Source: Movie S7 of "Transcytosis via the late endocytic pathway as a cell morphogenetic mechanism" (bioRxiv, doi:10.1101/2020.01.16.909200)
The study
The authors image terminal cells of the tracheal (airway) system in living Drosophila embryos. Each cell extends a branch containing a subcellular tube. The tube's membrane is the apical domain and the cell's outer membrane is the basal domain. The study asks how membrane is allocated to the two domains as the cell grows.

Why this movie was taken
No suitable probe follows plasma membrane lipids live in this tissue, so the authors imaged a membrane marker at high time resolution. CD4::mIFP, expressed in tracheal cells with btl-gal4, is a general membrane reporter, enriched in the plasma membrane but also present in other membrane compartments. No endocytosis block is mentioned for this movie. Single panel, apparently inverted greyscale (dark = more signal). The printed clock (mm:ss) runs from 00:00 to 25:20; this and the frame count suggest about 8 s per frame. Scale bar 3 µm. The paper's figures have anterior left and dorsal up; the movie itself carries no orientation label.

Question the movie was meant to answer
Where is labelled membrane found in the terminal cell, and how does its distribution change, if at all, over time?

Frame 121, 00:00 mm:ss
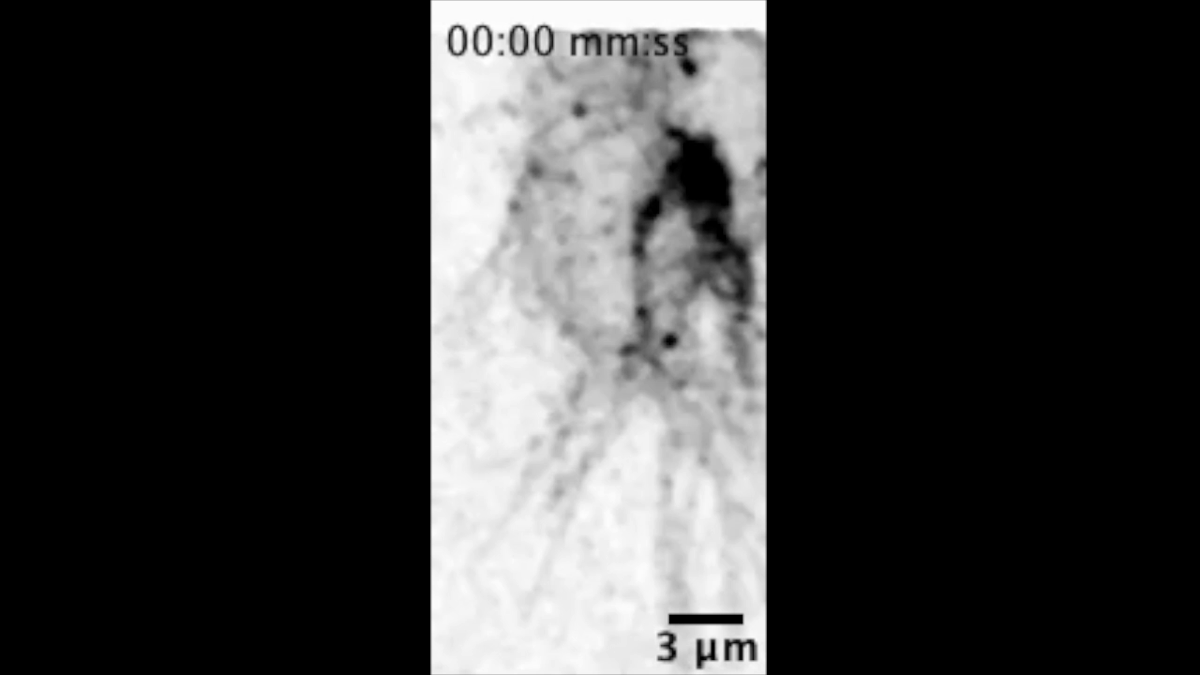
A tracheal terminal cell builds an airway inside itself: its basal plasma membrane faces the surrounding tissue, while an apical membrane lines a subcellular tube running through its cytoplasm. As the branch extends, both surfaces must enlarge. Secretory traffic can supply new membrane, and endocytosis can retrieve membrane for degradation, recycling or delivery to the opposite domain. CD4::mIFP labels the plasma membrane and membrane compartments within the cell, so following it every few seconds tests where membrane resides and whether it moves. It cannot by itself reveal a pool's origin or destination.

Here the cell appears to be in its exploratory, growing state: thin basal protrusions, probably filopodia, fan out from its tapering end and reach several micrometres beyond it. The reporter marks these and the cell's outline only faintly. Much more labelled membrane is concentrated in a mass about 3 µm long, from which two beaded tracts diverge like an arch, one running inside the filopodia-bearing cell, the other, with a ring-like profile, on the far side. Separate puncta probably represent vesicles or endosomes. In other work the tube grows in from the apical membrane where the terminal cell touches the stalk cell (PMC7661041), and btl-gal4 labels such neighbours too. The mass may therefore be apical membrane at that contact, the first tract the young tube, and the second a neighbour's membrane; clustered organelles or folded plasma membrane would look similar. Without an apical or endosomal marker, one frame cannot distinguish these.

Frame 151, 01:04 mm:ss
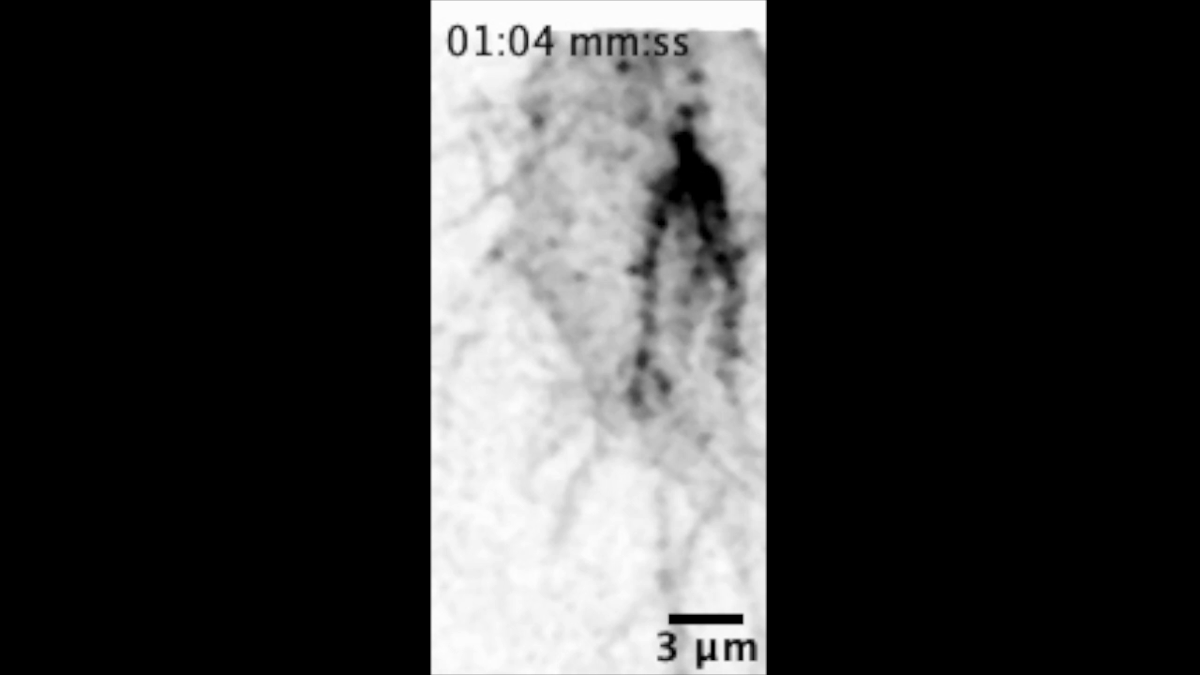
The cell reshapes its internal labelled membrane within seconds while keeping its overall layout. The dense mass stays near the same place but narrows, and both tracts remain joined to it. The tract on the cell-body side persists throughout and now ends in a small cluster or loop near the filopodial bases. Its partner changes more, with ring-like profiles coming and going before it becomes a longer beaded strand. This persistence suggests tracts organised around a lasting structure, perhaps the tube or microtubules, with mobile vesicles or tubules along them.

Puncta appear beside the first tract, and one position briefly shows a spur joined to it. That could be docking, budding or chance overlap. A punctum near the tip lasts most of the minute and then is no longer distinct, perhaps merged into the cluster or out of focus.

Basal filopodia also turn over: several long ones at the tip shorten or fade, others show on the flank, and a central one persists. No net transfer between domains can be inferred yet.

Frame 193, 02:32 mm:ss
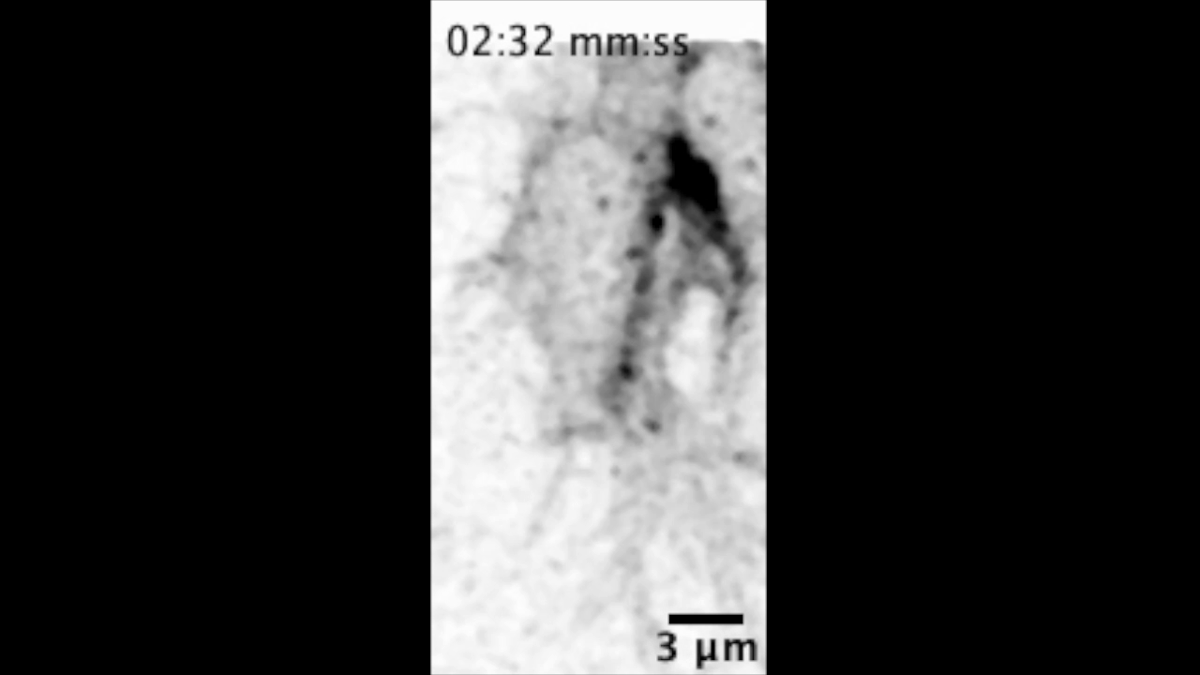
The cell keeps its main membrane store in place while redistributing material around it. The dense mass becomes a compact, elongated body, and its link to the cell-body-side tract weakens. Near that junction, labelled material gathers into a large punctum by about 01:44–02:00 that persists to 02:32, with a smaller neighbour appearing beside it at 02:16. This could be vesicle clustering or fusion, or a swelling on a tubule. The tract below remains as uneven beads, while its partner is strong until 01:44, then thins and shortens. A strand also leaves the mass toward the cell body around 01:12–01:28 and is later lost. Such turnover fits trafficking around a stable compartment, though focal shifts could contribute.

Between the tracts, a space widens to about 4 µm long. It is as unlabelled as the cell's surroundings, clearly paler than cytoplasm, so it is probably extracellular and separates the filopodia-bearing cell from a neighbour or a second lobe, rather than being a vacuole. Long filopodia fade at the tip, yet the mass shows no obvious matching gain, so retrieval from them is not demonstrated.

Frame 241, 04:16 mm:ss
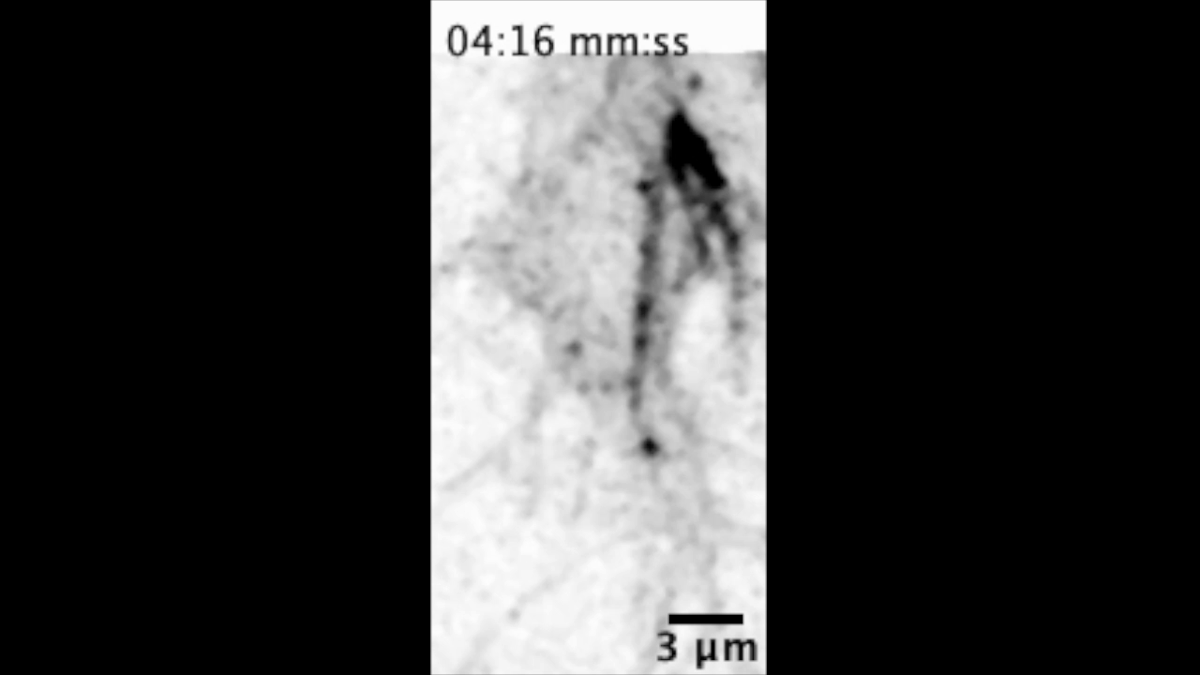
The cell now draws its internal membrane into longer, more continuous strands, while the dense mass stays put. The large junctional punctum lasts until about 03:20, then loses its outline as the cell-body-side tract fills in. By 03:52 a short bridge joins this tract to the mass again, though by 04:16 it has thinned. Material may have spread from the punctum along the tract, but defocus could look similar.

At the tract's far end, a punctum moves about 2.5 µm toward the filopodial bases between 03:04 and 03:36, apparently meeting another there. One compact spot then remains nearly still. Its pause-and-run behaviour suggests microtubule-based transport, then docking or fusion, but neither motors nor fusion is visible.

The partner tract, which had thinned, regrows as a fork of beaded strands from the mass, one running beside the pale space. The mass therefore looks like a hub exchanging membrane with tubules or vesicle trains, although net direction remains unresolved.

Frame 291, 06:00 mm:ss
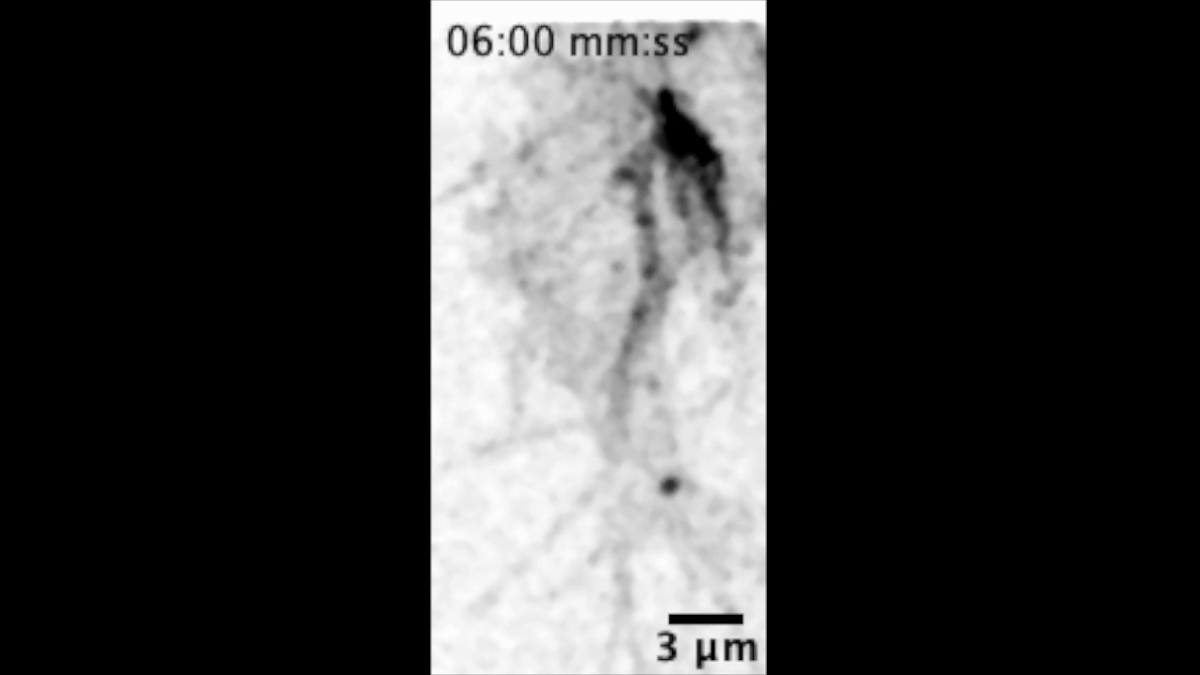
The cell moves membrane cargo near its tip first inward, then outward, while the dense mass shifts only about 1 µm. The tip punctum, described earlier as nearly still, slips about 1.4 µm back toward the mass by 04:56, then travels roughly 3 µm toward the filopodial bases by 06:00, staying compact. The outward trip averages about 0.05 µm/s, slower than typical motor-driven runs, but it is uneven, with a stall from 05:12 to 05:36. Short transport runs broken by pauses fit this better than smooth carriage by an advancing tip, though cytoskeletal flow could contribute.

The cell-body-side tract touches the punctum until about 05:12, fades back from it by 05:20, then reaches outward again as a thinner, bent strand. The punctum thus appears separable from it, probably a large endosome or vesicle cluster. Near the mass, this tract repeatedly forms beads, an arched link and a side bulge, while the partner's fork becomes one strong strand with a fainter inner branch.

The pale space loses its closed outline and opens toward the outside, as an extracellular gap would. Filopodia, sparse around 05:04–05:20, fan out clearly again by 06:00, though refocusing could contribute.

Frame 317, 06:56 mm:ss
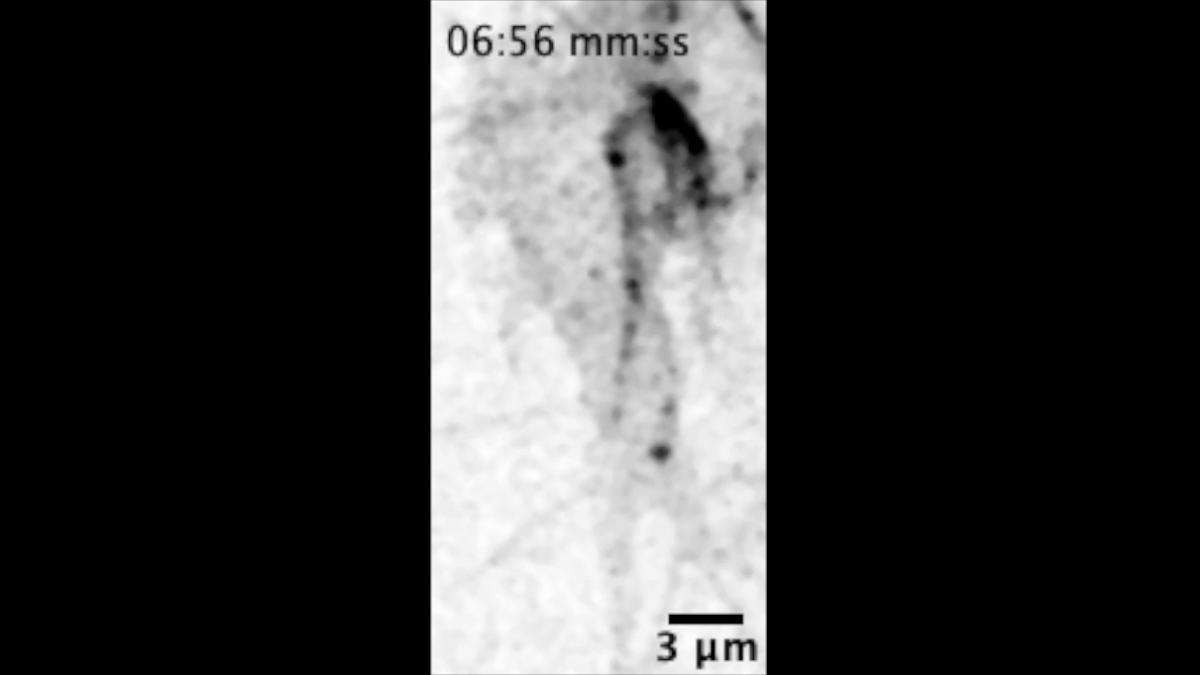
The cell moves its tip cargo back toward the dense mass, so the earlier outward trip was not one-way delivery. The tip punctum retreats about 1 µm, mostly in one step between 06:32 and 06:40, then nearly stops while the mass stays put. This reversal weakens carriage by a steadily advancing tip; bidirectional microtubule transport or local cytoskeletal pulling would fit better. A smaller punctum beside it at 06:24 lies about 2 µm closer to the mass by 06:32. If it is the same one, it ran at roughly 0.3 µm/s, plausible for motor-driven transport.

Near the mass, the side bulge persists and condenses into a compact punctum, joined by an arched link, while its tract thins into beads. This could be tubule swelling or vesicle clustering. The partner's two strands shorten into a beaded network, briefly bridged to the other tract around 06:48. Membrane is thus rearranging between tubular and punctate forms, with no clear net flow toward either domain.

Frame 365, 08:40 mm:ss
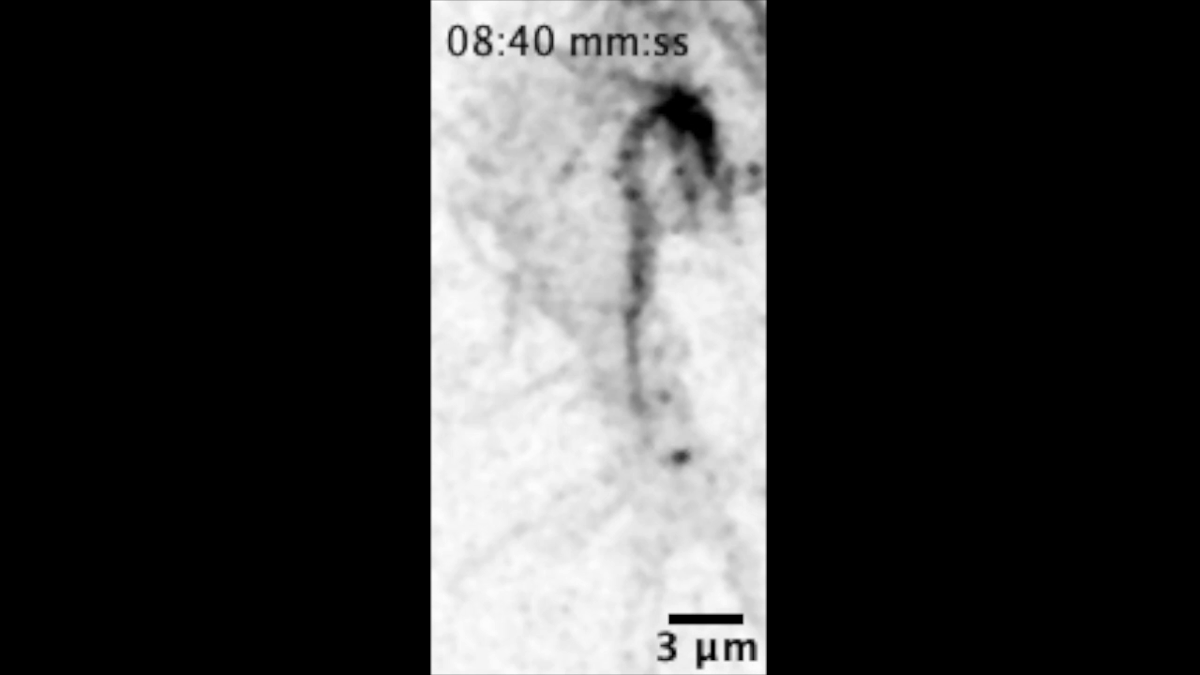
The cell restores a continuous labelled path between its dense mass and the cell-body-side tract. The arched link, loose and beaded until about 08:16, is a firm strand by 08:40, and the tract beyond it thickens and fills in. Refilling along the same course for a second time strengthens the idea of a lasting scaffold, possibly the subcellular tube, with membrane delivered or spreading along it.

The compact side punctum creeps about 1.4 µm away from the mass by 08:16, then is barely distinct from the tract at 08:40. It may have merged there, though overlap would look similar. On the partner side, strands briefly close a loop with the tract near 07:28–08:00, then separate.

The tip punctum moves about 1.5 µm outward from 07:12 to 08:00, then retreats nearly 1 µm. Such slow back-and-forth motion suggests cargo held locally, by a tether or opposing forces, rather than steady delivery. The mass shows no clear depletion as the tract fills, so its source remains unresolved.

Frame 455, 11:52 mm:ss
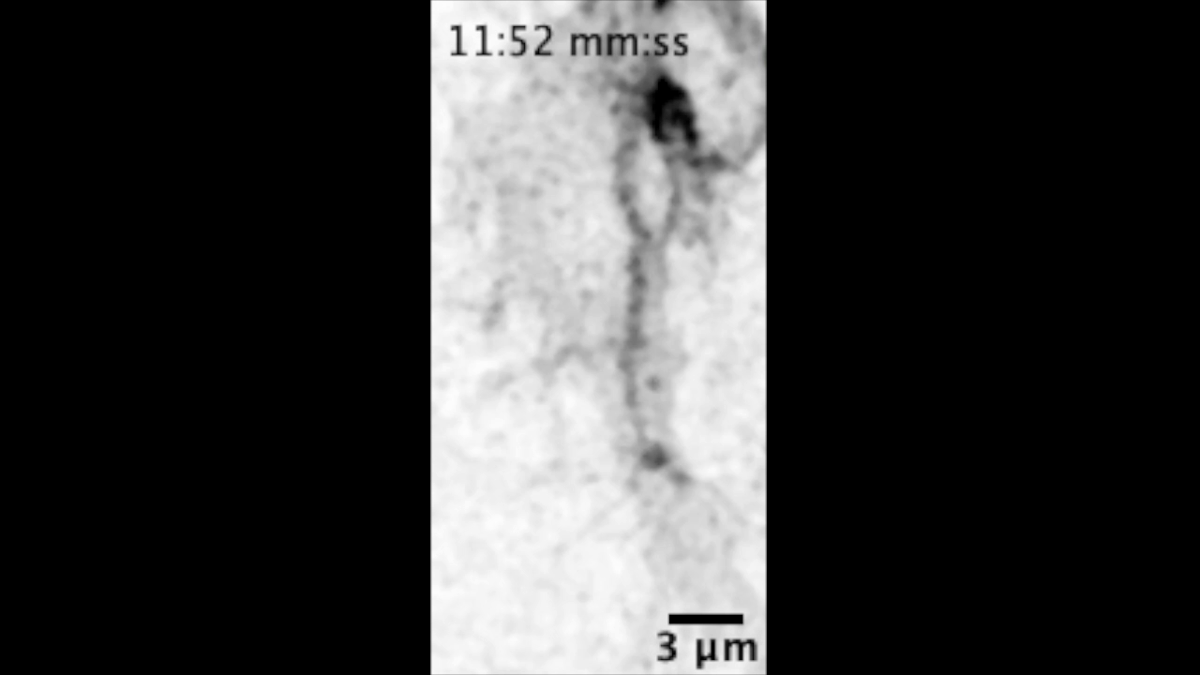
The cell joins its internal strands into a fork: two strands below the mass converge into one shared tract by 09:12, and by 11:52 they enclose an oval about 4 µm long. The oval's interior is labelled about as strongly as nearby cytoplasm, whereas the pale space farther out, on the tract's flank, stays as blank as the surroundings. These are therefore two different things: the gap is probably extracellular, and the oval is probably cytoplasm between two strands, or a dilated part of the tube.

The compact punctum at the start of the tract remains beside the cell-body-side strand through most of the interval. It is sharpest at 09:44 and 10:48, creeps about 1.2 µm outward between those times, slips back nearly 1 µm by 11:12, and is paler by 11:28. A long-lived endosome held at one site and drifting through focus would fit; budding and re-fusion are possible but not needed.

Near the tip, two puncta draw together as the tract extends to meet them, suggesting cargo exchange there. The dense mass shortens and shows pale gaps, so it is probably packed vesicles or folded membrane. Filopodia persist but shift, without visible transfer to the mass.

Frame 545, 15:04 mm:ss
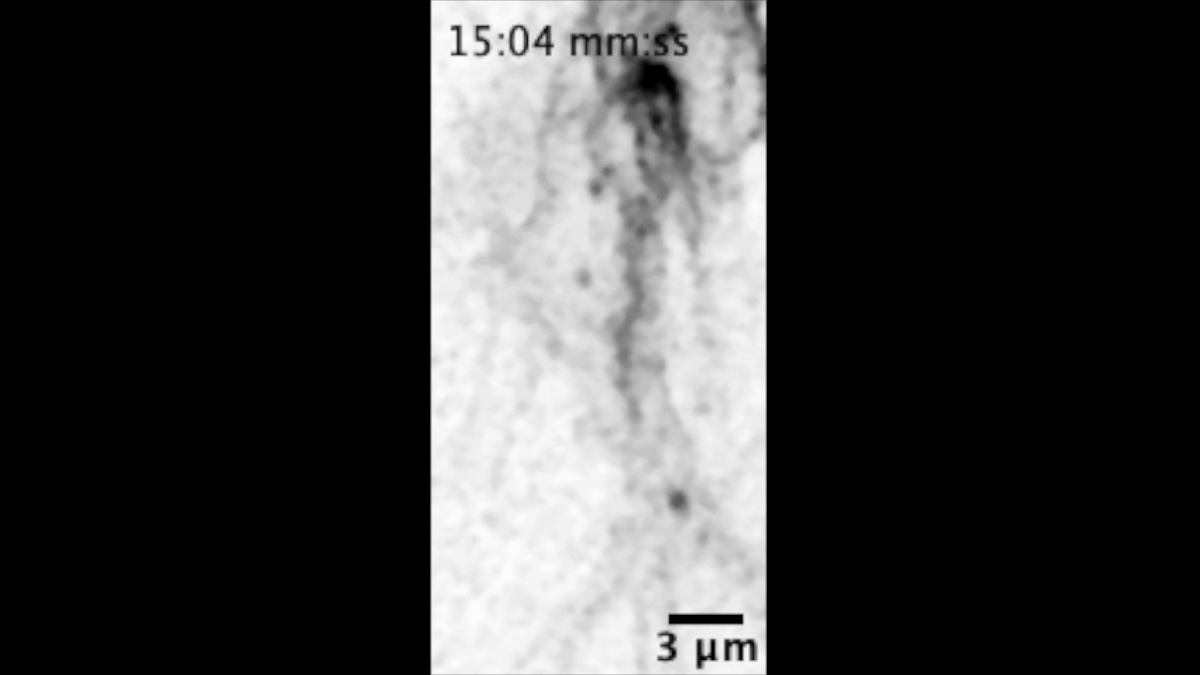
The cell loosens its dense membrane mass into strands that run toward the shared tract. From 12:16 a limb extends down the mass's flank, and by 15:04 the mass is a streaked fan about 5 µm long, while its core stays dense. This supports packed vesicles, tubules or folded membrane, though a focal shift could exaggerate the spread.

From 13:20 to 13:36 the shared tract resolves into parallel beaded lines about 1 µm apart, as tube walls or two neighbouring strands would look. Beads along it come and go between successive frames, including a dense one at the tract's start at 14:00, so their direction cannot be followed. Beside the tract, a fainter punctum can be: it creeps about 2.6 µm toward the mass between 14:00 and 15:04 (roughly 0.04 µm/s), showing inward traffic outside the main strand.

A punctum on the outer strand wanders no more than about 1 µm from 12:16 to 15:04, as if tethered. The tip's two puncta give way to one, perhaps by fusion, ending about 1.5–2 µm farther out. The oval keeps its outline through nearly all of these minutes and is only faint at 15:04, so its bounding strands probably follow a lasting structure.

